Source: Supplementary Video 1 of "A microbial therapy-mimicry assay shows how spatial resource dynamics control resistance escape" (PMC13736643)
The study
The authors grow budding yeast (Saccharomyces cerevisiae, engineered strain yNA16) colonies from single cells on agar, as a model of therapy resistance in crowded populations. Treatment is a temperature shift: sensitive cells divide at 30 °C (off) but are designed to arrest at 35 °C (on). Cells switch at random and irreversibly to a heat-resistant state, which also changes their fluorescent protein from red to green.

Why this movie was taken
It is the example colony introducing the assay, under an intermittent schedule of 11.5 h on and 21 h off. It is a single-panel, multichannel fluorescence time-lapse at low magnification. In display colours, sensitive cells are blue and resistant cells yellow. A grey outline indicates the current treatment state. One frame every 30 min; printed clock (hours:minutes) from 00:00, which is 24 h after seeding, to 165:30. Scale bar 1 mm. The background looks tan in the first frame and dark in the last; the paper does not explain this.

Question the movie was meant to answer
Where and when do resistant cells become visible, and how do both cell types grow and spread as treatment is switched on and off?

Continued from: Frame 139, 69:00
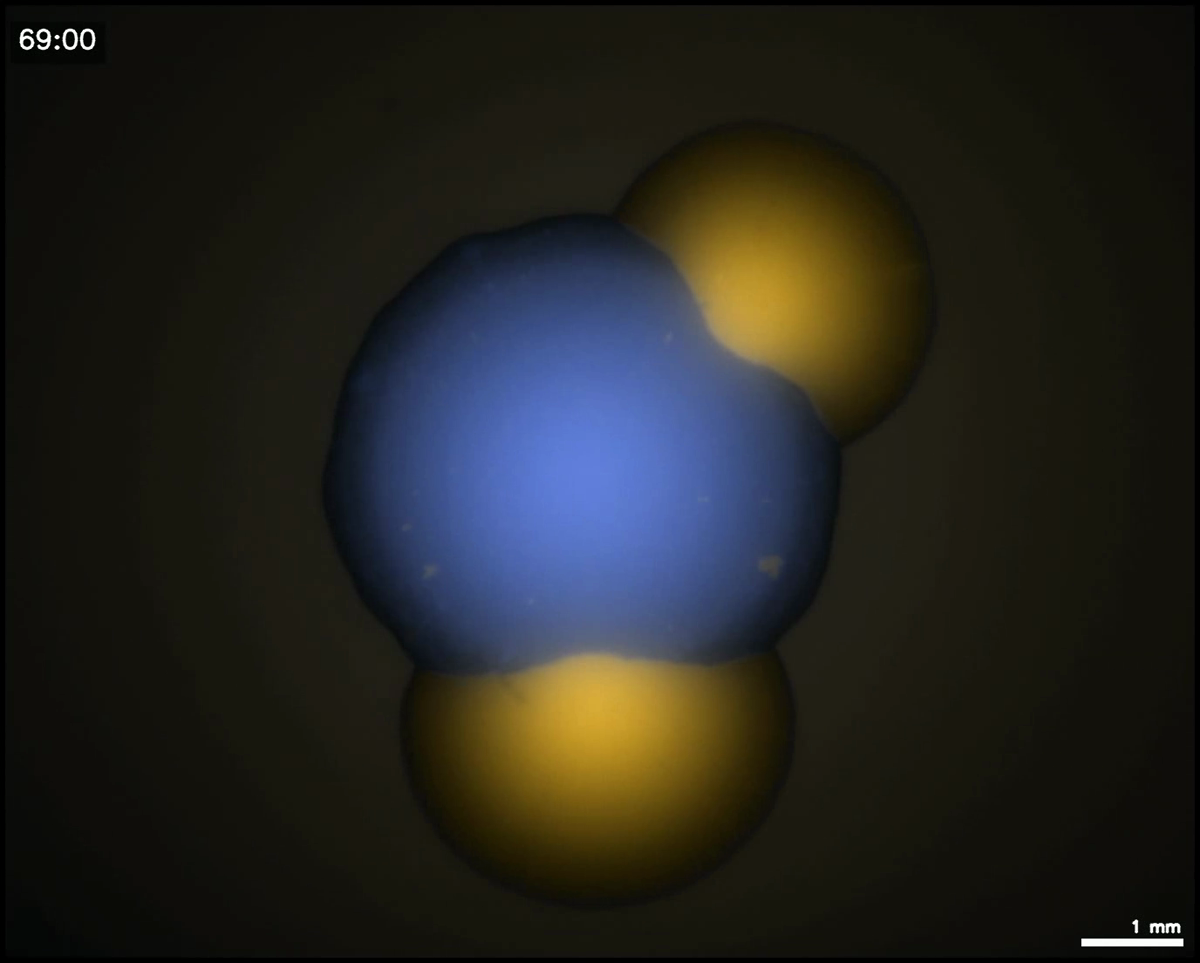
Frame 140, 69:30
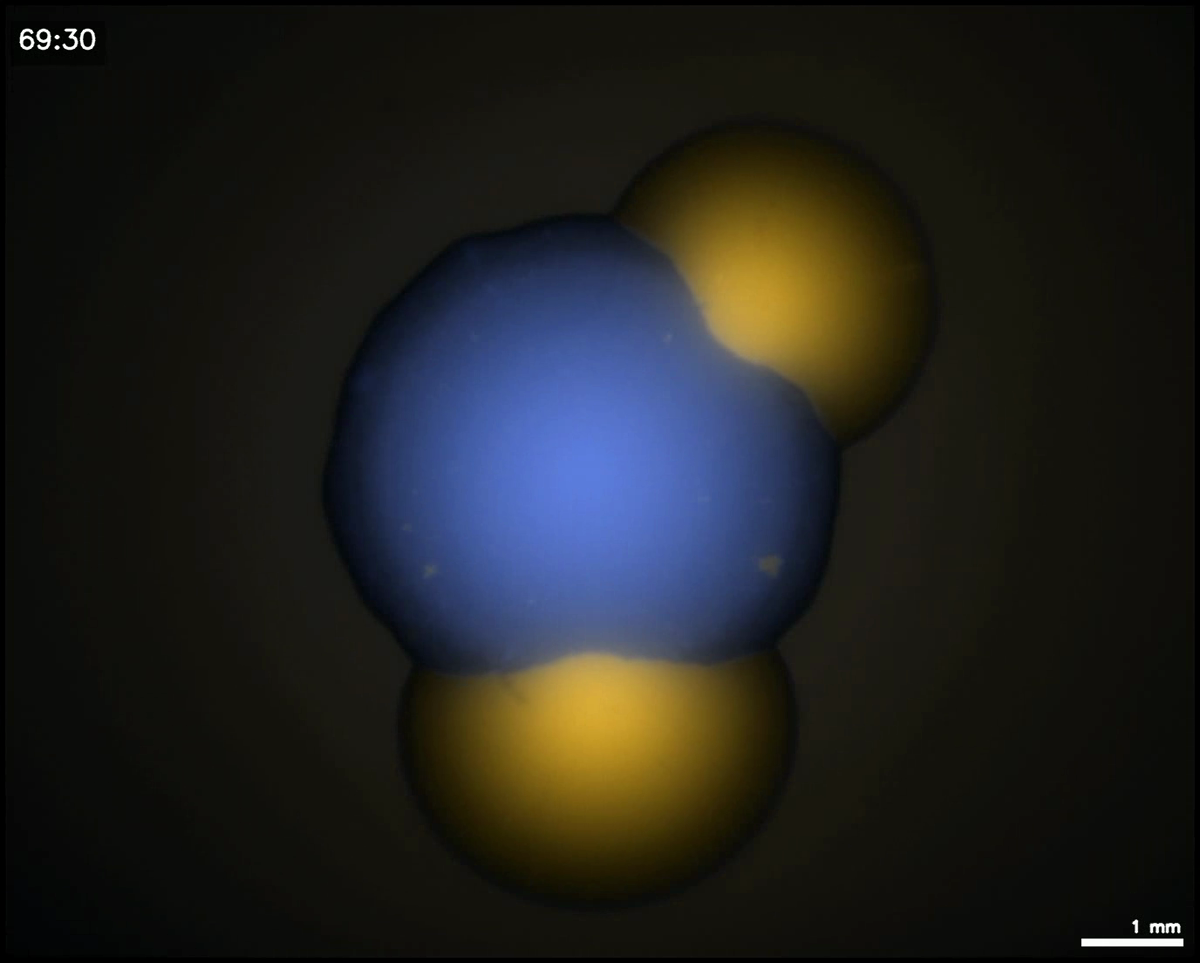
The system keeps its course: sensitive cells remain stalled about 7 h after heat ended, while the resistant clones continue adding cells at their open margins. The free sensitive rim shows no measurable movement, although its original speed would have added about 35 µm, so the blocked function has not yet returned in enough cells to drive spread.

The bump clone widens slightly, from about 3.85 to 3.9 mm, and the second clone's outer edge advances perhaps 20–25 µm. These steps are close to the measurement limit but fit the earlier pace of about 50 µm per hour. The boundaries between resistant and sensitive cells stay fixed, so growth still goes into open agar and not into the packed population behind.

The third lineage keeps its size. The deeper flecks look fainter, but the agar dims too, so this is not evidence that resistant cells are dying or losing their fluorescent protein.

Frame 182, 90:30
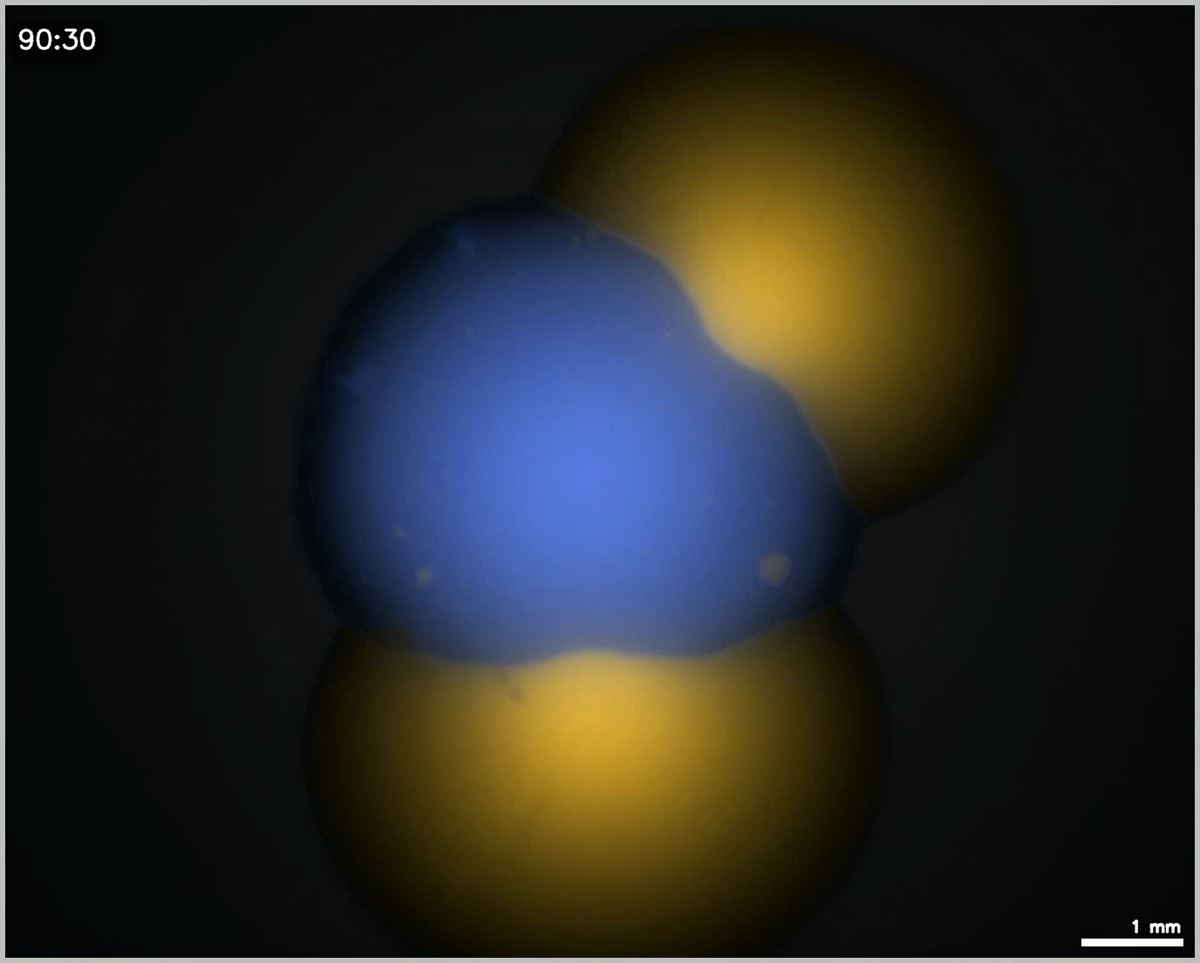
The sensitive cells again recover only shortly before heat returns, while resistant cells take more of their open edge. Their free rim creeps no more than 30-50 µm through 80:00, then speeds up, about 17-18 h after the previous heating ended and before the outline reappears at 83:00. It gains roughly 0.25 mm by 90:30, peaking near 35 µm per hour around 84:00-87:00 and slowing to about 20 by the end, so arrest is setting in. Restart after a fixed lag, followed by slow arrest, explains why regrowth falls around the start of heating. Brighter sensitive patches just behind the rim may be restarted families thickening locally.

Resistant growth persists throughout: the bump clone widens from about 3.9 to 5.7 mm, and the second clone's front advances roughly 1.0 mm. Both average about 45-50 µm per hour, slightly slower than before. An untreated colony in this study slows to a similar speed at this age, so local nutrient depletion or drying is a likelier cause than treatment. By spreading around the sensitive flank from opposite sides, they shrink its open gap from about 2.1 to 0.9 mm.

Near that gap, the confined third lineage enlarges from about 0.24 to 0.32 mm. Resistance therefore still allows slow interior growth, but not escape to the edge.

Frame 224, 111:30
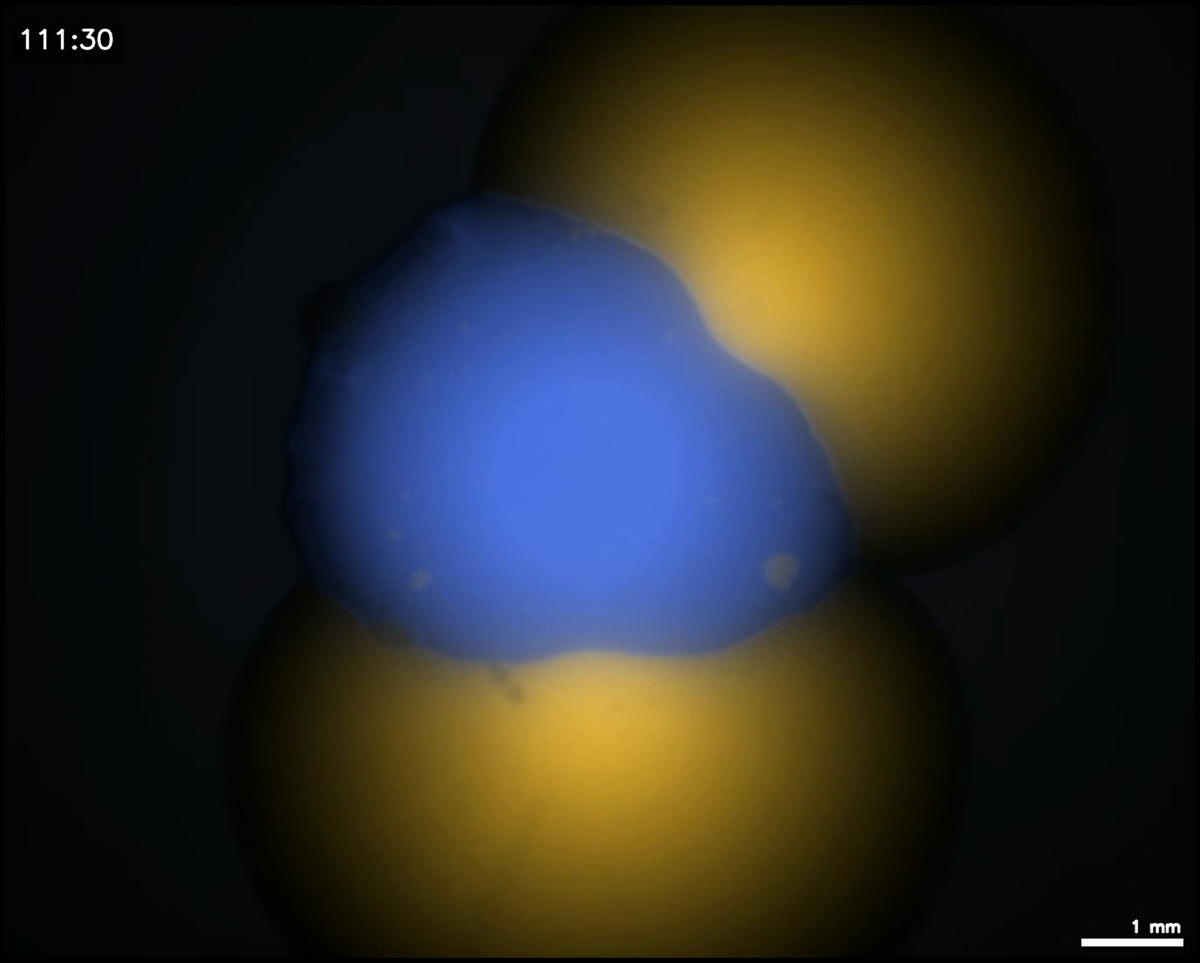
The resistant lineages have sealed off one sensitive flank. The clones' margins converge over the shrinking gap and appear to meet by 111:30, so sensitive cells and the third lineage there have lost their open agar. That lineage enlarges only slightly, to about 0.35 mm, and shifts outward by well under 0.1 mm.

Heating ends at 95:00, yet the remaining free sensitive rim gains only about 0.1 mm overall, repeating the slow arrest and long recovery. One exception starts as a small stretch of far-flank rim that lacks the sensitive signal of its neighbours, seen from about 98:00; it bulges outward from about 102:30 and reaches roughly 0.45 mm across. It begins to spread while its neighbours are still stalled, which sets its cells apart from ordinary recovering sensitive cells, but no resistant marker identifies it yet. Nearby rim stays scalloped, again suggesting uneven recovery.

The bump clone widens from about 5.7 to 7.3 mm, and both clones' outer edges average roughly 40 µm per hour. This continued slowing through heat on and off fits gradual nutrient depletion or agar drying better than treatment.

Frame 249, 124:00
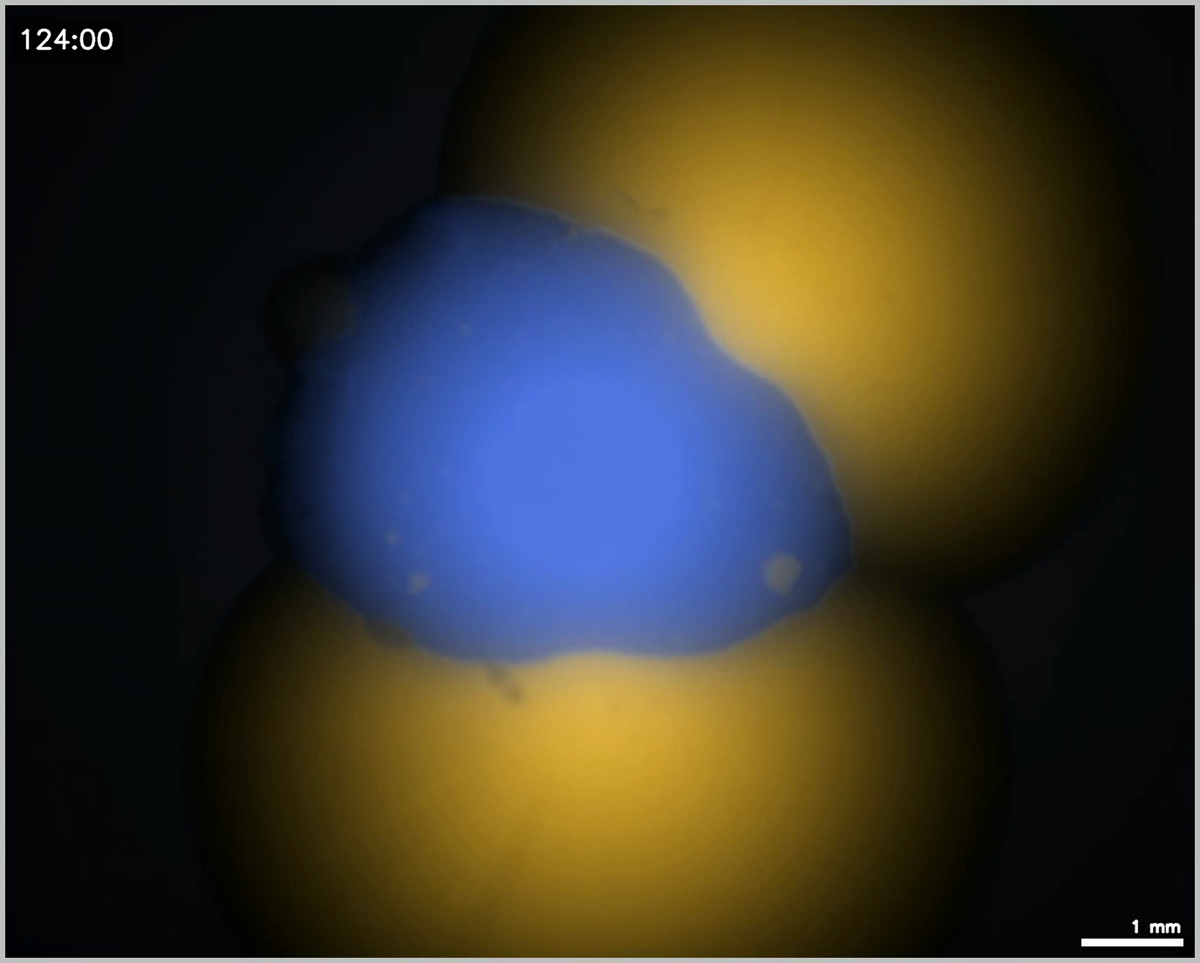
A new lineage is taking hold on the last stretch of rim that the sensitive cells still own. The dim bulge left unidentified earlier widens from roughly 0.5 to 1.0 mm. It advances about 30-35 µm per hour, through both the end of the cool period and the new heating, faster than the sensitive rim beside it. It now shows weak signal from both markers in nearly equal amounts, far below the sensitive signal of its neighbours and unlike the strongly resistant-marked older clones. Its growth fits heat resistance; its marker state does not show ordinary switching. It probably began from one cell at the open margin, while neighbours were stalled.

Heat returns at 115:30, yet the free sensitive rim gains about 0.2 mm, still scalloped. As in earlier cycles, uneven recovery overlaps the next heating, and arrest is not yet visible.

The large clones' outer edges still advance, but more slowly, about 30-40 µm per hour; the bump clone widens from about 7.3 to 8.1 mm. Their meeting point has moved outward by a few tenths of a millimetre, confirming that the sensitive flank is sealed. The third lineage behind it stays near 0.35 mm, enclosed despite its resistance.

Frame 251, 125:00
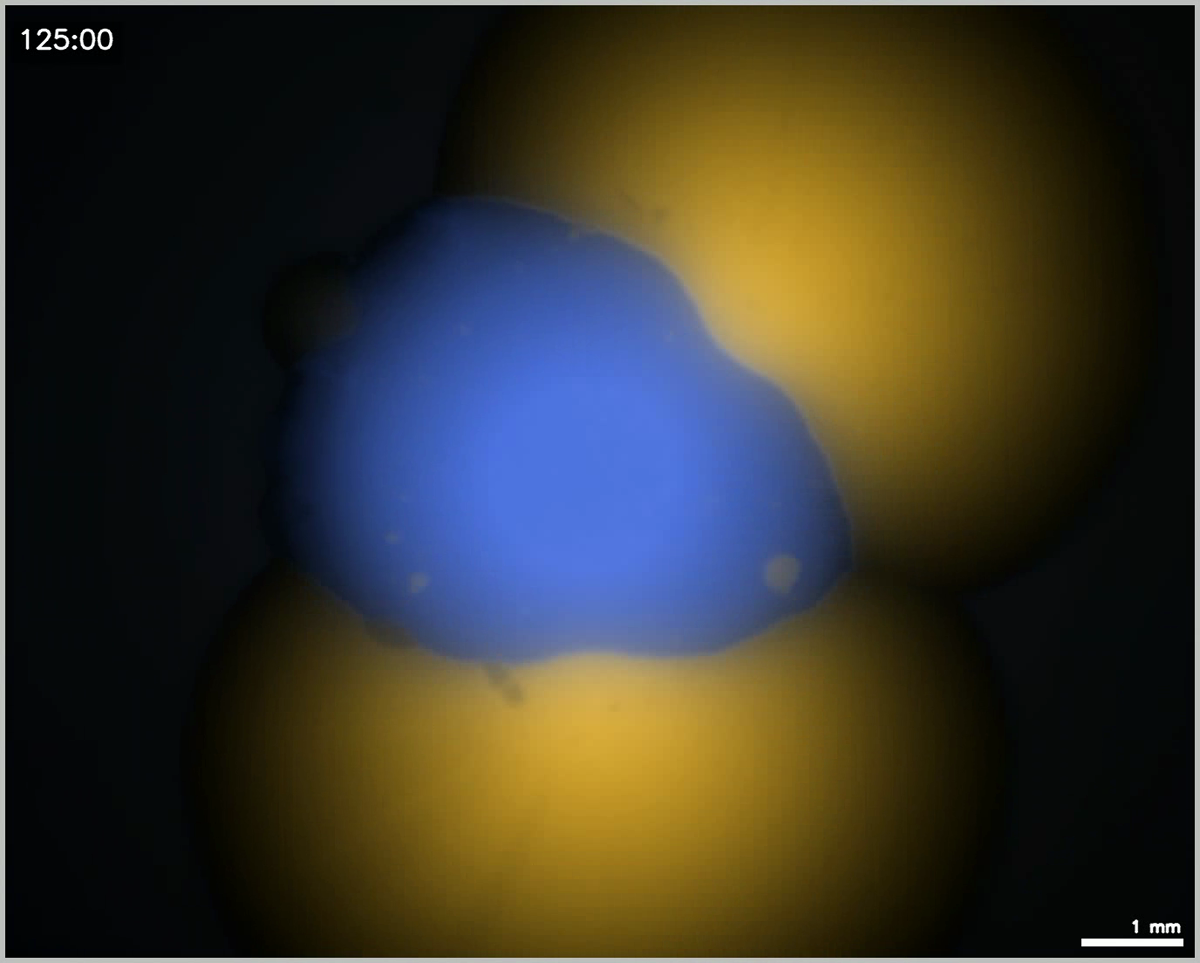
The colony keeps its course over this hour, with resistant cells expanding slowly at open agar while the sensitive population moves little. The treatment outline is still present, roughly 9.5 h into this heating, about when the sensitive rim stalled in earlier cycles. Its free edge shows no clear gain, which would fit arrest setting in, but at the recent pace of about 20 µm per hour one hour's growth would be hard to detect anyway.

The second clone's outer flank advances perhaps 40-50 µm and the young rim lineage roughly 20-30 µm, both close to the measurement limit. Continued growth of that young lineage under heat would support its being resistant, but needs a longer interval to confirm.

The boundaries between resistant and sensitive cells, the enclosed third lineage and the deeper flecks do not change. Resistant-channel signal drops across both large clones and the bare agar at 124:30 and returns by 125:00, too fast and uniform to reflect protein loss or death, so it is an imaging fluctuation.

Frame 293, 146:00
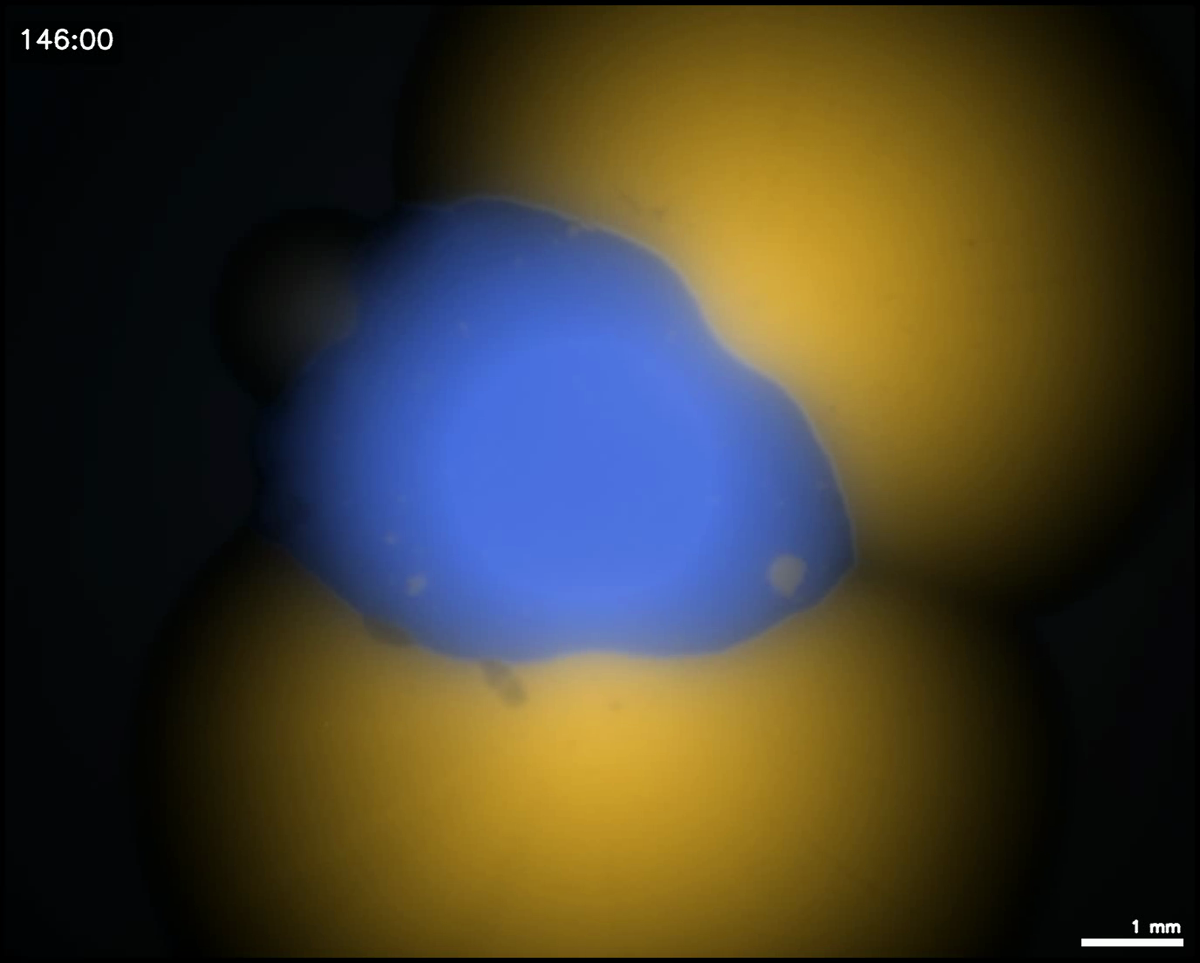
The new rim lineage is closing off most of what open edge the sensitive cells still had, during an interval almost entirely without heat (the outline is gone by 127:30). It widens from about 1.0 to 1.9 mm and brightens at its centre as it presumably thickens. Both markers rise together there and stay weak, so its growth, not its marker, is what points to resistance. On one side it nearly meets the second clone, leaving only a sliver of sensitive rim; on the other, the sensitive gap shrinks from about 1.8 to 1.2 mm. That remaining rim stalls until roughly 135:00 and then gains only about 0.1 mm, unevenly. At a similar time after earlier heatings it had begun to spread faster, so permissive temperature alone no longer restores its spread.

The young lineage advances roughly 20-25 µm per hour and the bump clone's flanks about 25, yet the bump clone managed 55 when it was this small. This shared slowing points to depleted or drying agar rather than clone age.

The enclosed third lineage hardly changes.

